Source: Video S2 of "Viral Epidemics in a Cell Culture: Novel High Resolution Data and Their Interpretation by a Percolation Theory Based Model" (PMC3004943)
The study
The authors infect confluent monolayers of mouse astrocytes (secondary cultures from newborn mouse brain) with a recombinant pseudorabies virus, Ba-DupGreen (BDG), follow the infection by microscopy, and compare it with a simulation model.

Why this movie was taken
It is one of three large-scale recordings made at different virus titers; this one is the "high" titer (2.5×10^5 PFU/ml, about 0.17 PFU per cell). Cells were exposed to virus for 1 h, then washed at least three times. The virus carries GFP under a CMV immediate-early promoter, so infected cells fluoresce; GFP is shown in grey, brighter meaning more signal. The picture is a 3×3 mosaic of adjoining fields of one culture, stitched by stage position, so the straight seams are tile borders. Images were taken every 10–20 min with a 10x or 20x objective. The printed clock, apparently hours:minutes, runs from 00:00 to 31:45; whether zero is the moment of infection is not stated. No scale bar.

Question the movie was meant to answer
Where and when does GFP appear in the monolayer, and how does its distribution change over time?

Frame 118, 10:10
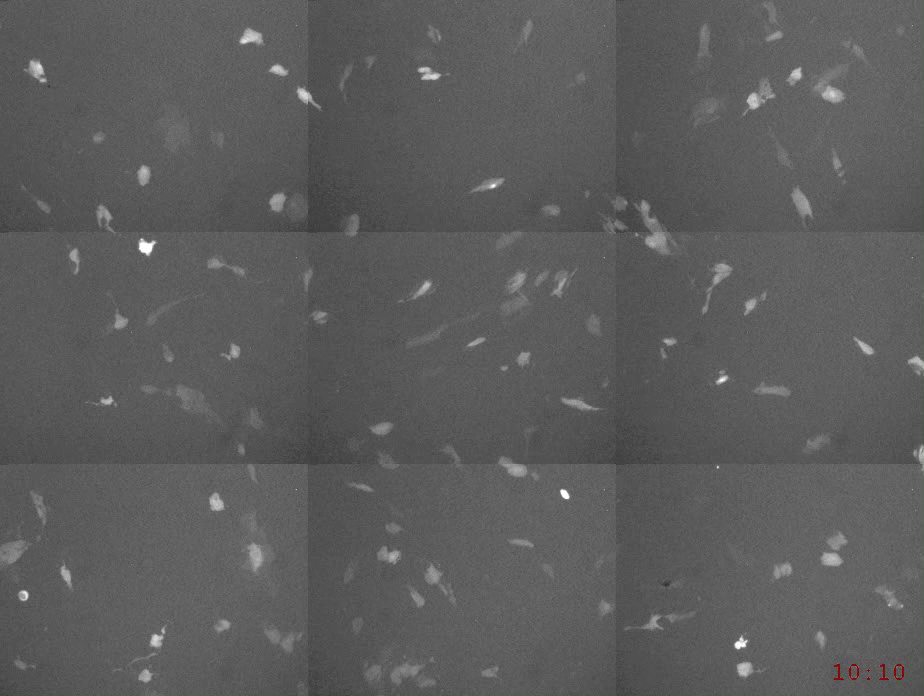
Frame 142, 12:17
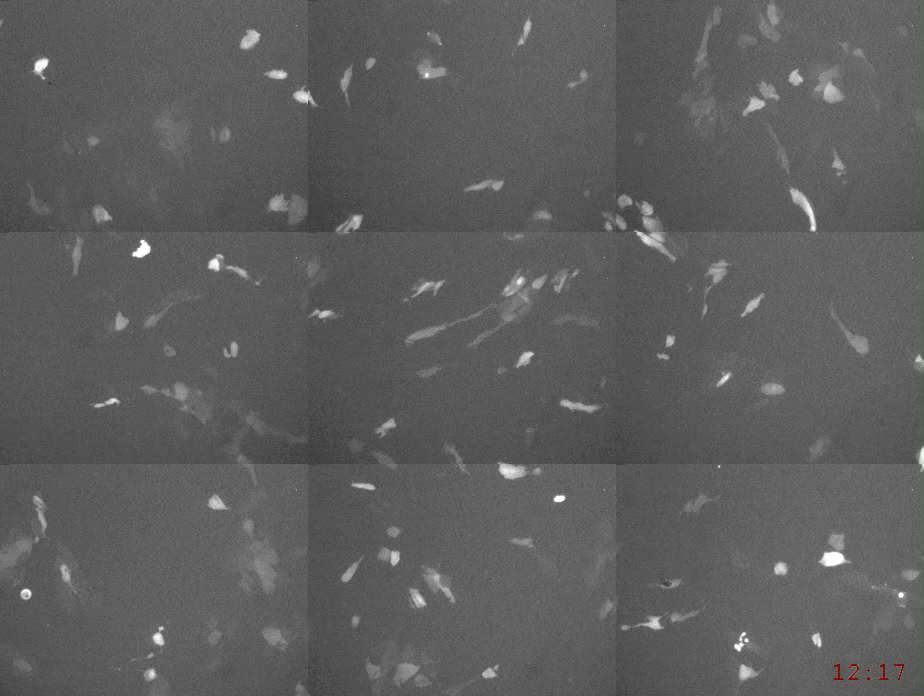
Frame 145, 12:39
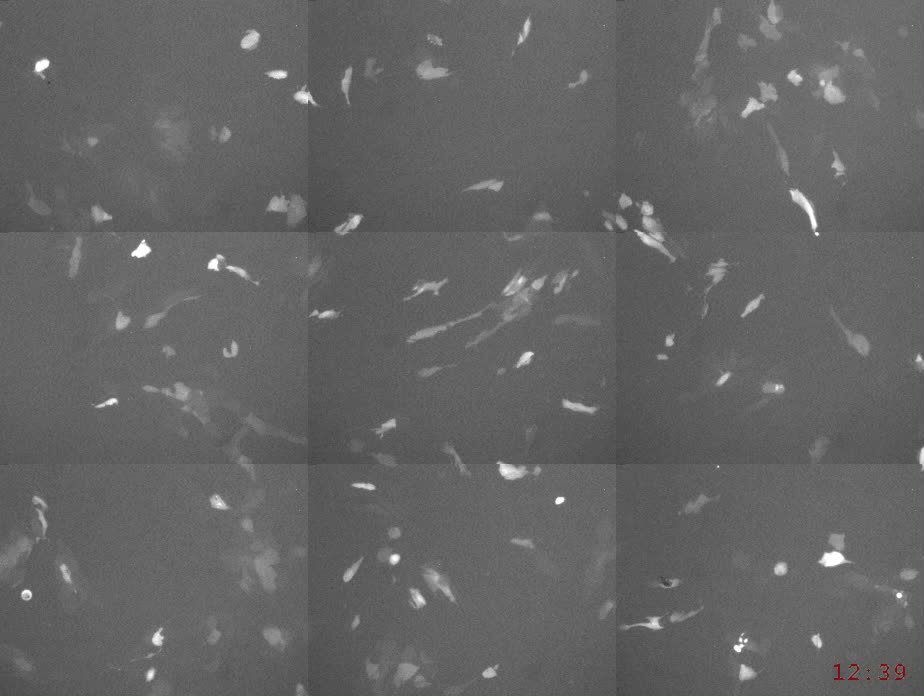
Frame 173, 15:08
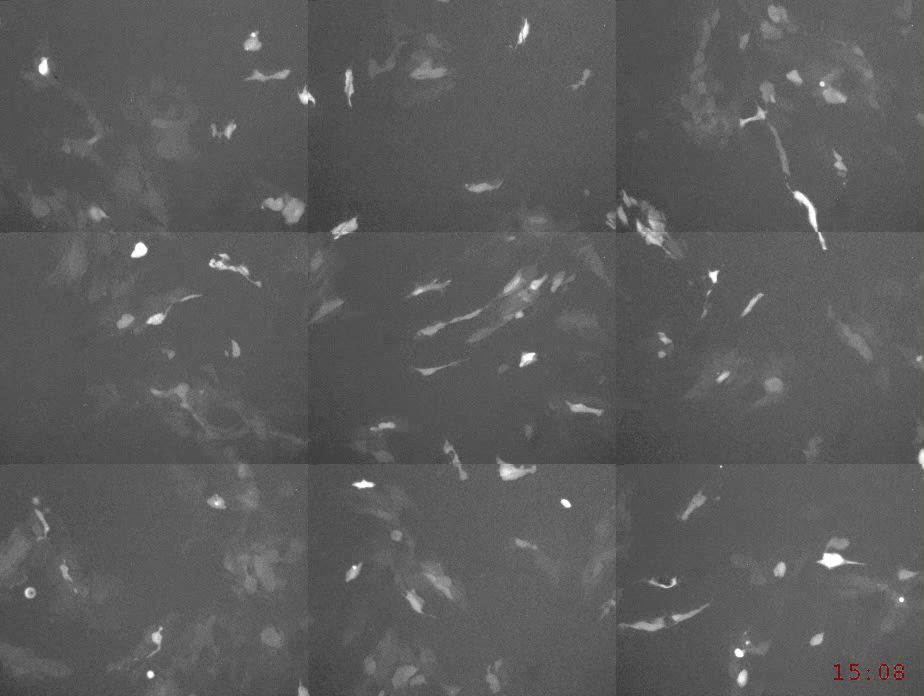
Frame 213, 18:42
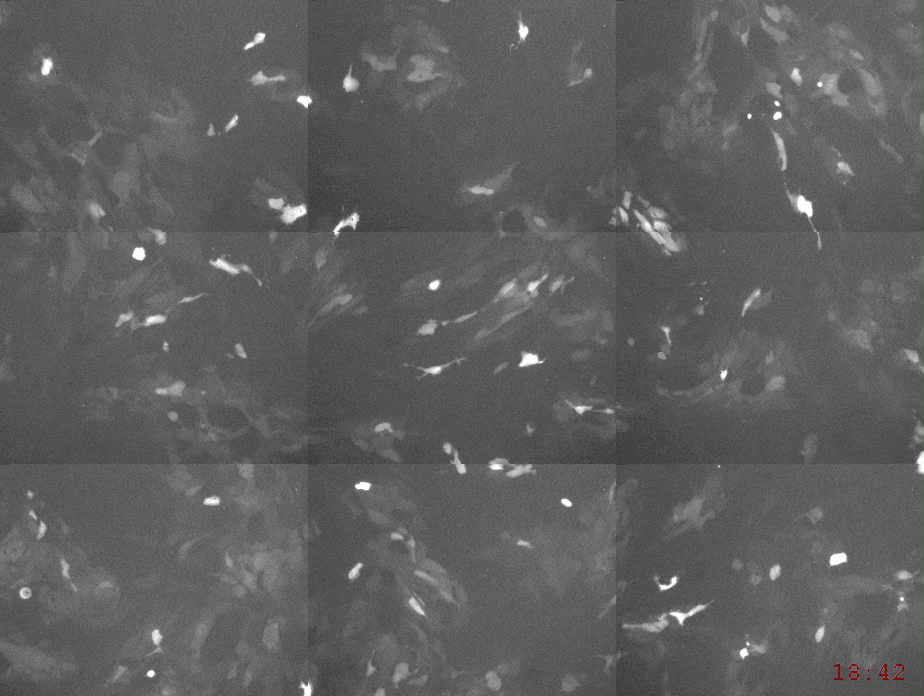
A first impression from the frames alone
Recurrent one-step change from compact and bright to broad and dim, with GFP conserved. Seen: compact positives are replaced within one or two time points by larger paler bodies in the same place, from about 08:03 to 30:17. In the best measured case (11:35 to 11:56) area doubles while total GFP stays within about 5%. The middle right oval, which lost about a quarter, is a contrasting case. Inference: either filling of a GFP-negative neighbour through a fusion pore, or sudden relaxation of a contracted cell. The wide range of times suggests a per-cell random event, not a stage reached at a fixed age.

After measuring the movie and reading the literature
Infected cells abruptly fill a larger shape
In a sheet of virus-infected mouse astrocytes, seven small bright cells abruptly lost brightness between two pictures about 21 minutes apart while a larger, dimmer cell shape lit up in or beside the same place, which is more likely fusion with a neighbour than a contracted cell relaxing, though no test of fusion itself was possible.

Fusion could not be tested directly: the film has no nuclear or membrane label and no fusion-deficient virus, and its true time step is about 21 minutes. What follows separates what is seen from what is inferred.

Seen: of 17 candidate places in this movie, 7 are clear one-step changes from a compact bright body to a broader, dimmer one, or to a filled neighbouring shape. The best lies at the right edge. Between 11:35 and 11:56 a small cell becomes a body 2.5 times larger with a long process, its peak falls to a third and total GFP changes by about 10%. In five fully framed, isolated cases total GFP stays within 10%. By a second measure that holds less well: the lower central case recovers only 61% of what was lost, and two others about 80%. Two of the reader's examples fail, because one broadens over several steps and one was already broad.

Inferred: fusion with a neighbour, which I put at about 62%. Territory at background for four points lights up in one step in all six clear cases that have such territory. Two cases have a distinct faint neighbour, and both neighbours brighten exactly as the bright body vanishes; only one is fully in frame, so the key test rests on a single clean case. In two other places already-dim area did not brighten.

Against fusion: three of the best donors had contracted beforehand, and part of the right-edge cell's new shape was area it had recently left. Abrupt collapses in the other direction occur. Playing the movie backwards gives 2 hits against 9 here, but 6 against 6 in the highest-titer movie and 1 against 0 in the low-titer one, so the direction in time is not established across movies. Relaxation of a contracted cell therefore keeps about 30%, and the events may be a mixture. Random timing per cell is untested.

The source paper does not mention any of this: 'fusion' there means merging plaques. Figure 7, which shows this experiment, gives only single stills, and Figures 2, 8 and S3 cannot decide it.

The nearest paper opened shows that PRV, and more slowly a Bartha strain, makes cultured neurons form fusion pores through glycoprotein B; another shows varicella-zoster-infected cells filling axons with GFP. What remains new is the setting, primary astrocytes, in a handful of events. Imaging at minute intervals with nuclear and membrane labels would decide.

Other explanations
1. Re-spreading of a contracted cell (about 0.3 as the main cause, and probably true of some). For: D, B and F all contracted beforehand. In D, 77 of 324 receiving pixels had been positive and were fading (25 to 8) before refilling; B has thin trailing lines pointing to where the broad body appears; F was elongated until about frame 180 and its positive area fell from about 496 to 199 px before the event. One-step collapses in the opposite direction occur, e.g. main (894,635). Conserved GFP is expected too. Against: D had been compact since first detection at frame 88 and 191 receiving pixels were at background just before; re-spreading would not brighten the separate neighbour seen in E.
2. Rounded cell or debris floating off and uncovering a dim cell (about 0.03 for the clear cases; common in S3). Against: GFP would not reappear in the new outline.
3. Lysis with uptake by neighbours (about 0.02). Against: released GFP should dilute in the medium.
4. Gap junctions: GFP is too large (established knowledge).
5. New viral expression coinciding with donor loss (about 0.02). Against: D itself brightened gradually on first detection, frames 88-116.
6. Focus, stitching or display artefact (about 0.01). Neighbours do not change at the same step, drift is below 0.4 px, and D, B and F lie away from seams. Saturation and the unknown display curve make totals approximate.

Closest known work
Nearest opened: PMC2763221 (passages). PRV forms fusion pores between cultured rat sympathetic neurons, passing small then large dyes, with syncytia later; absent without gB; delayed but not abolished with Bartha-GFP. Same: PRV, including a Bartha strain, and content mixing between cells. Differs: neurons, both partners infected, injected dyes and electrophysiology.
PMC4431828 (opened, passages): cells infected with varicella-zoster virus fuse with axons and fill them with free GFP, by time-lapse, without new protein synthesis. Same: GFP of an infected cell filling another cell. Differs: virus and cell types; no measured donor loss in the passages read.
PMC5962101 and PMC10142178 (abstracts only): herpesvirus fusion and syncytia in cell culture.
Left as new: only the setting, primary mouse astrocytes with Ba-DupGreen, and one-step filling with total GFP measured in 7 candidates. Searches cover titles and abstracts only and found no such time-lapse.

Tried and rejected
First detector (pixel loss with adjacent gain), forward/reversed: main 11/4, S3 18/16, S1 2/2; many hits were shape changes, debris or clutter. Strict object detector: main 9/2, S3 6/6, S1 0/1. It missed A and E, which came from the first detector. A running-maximum measure of new territory gave only 0.41 (D), 0.35 (B), 0.20 (A), 0.12 (F) and 0.01 (E); I set it aside because accumulated noise inflates the maximum, but it may also record earlier occupancy by the same cell, which would favour relaxation. Outline overlap falls to 0.5-0.7 eight steps later, so the final shape is not fixed. Dropped: G, the upper-central base cell, (909,620), (783,153), (424,72), (358,479), (415,379), (349,571). Not possible: nuclear counts, membrane continuity, systematic age at event.

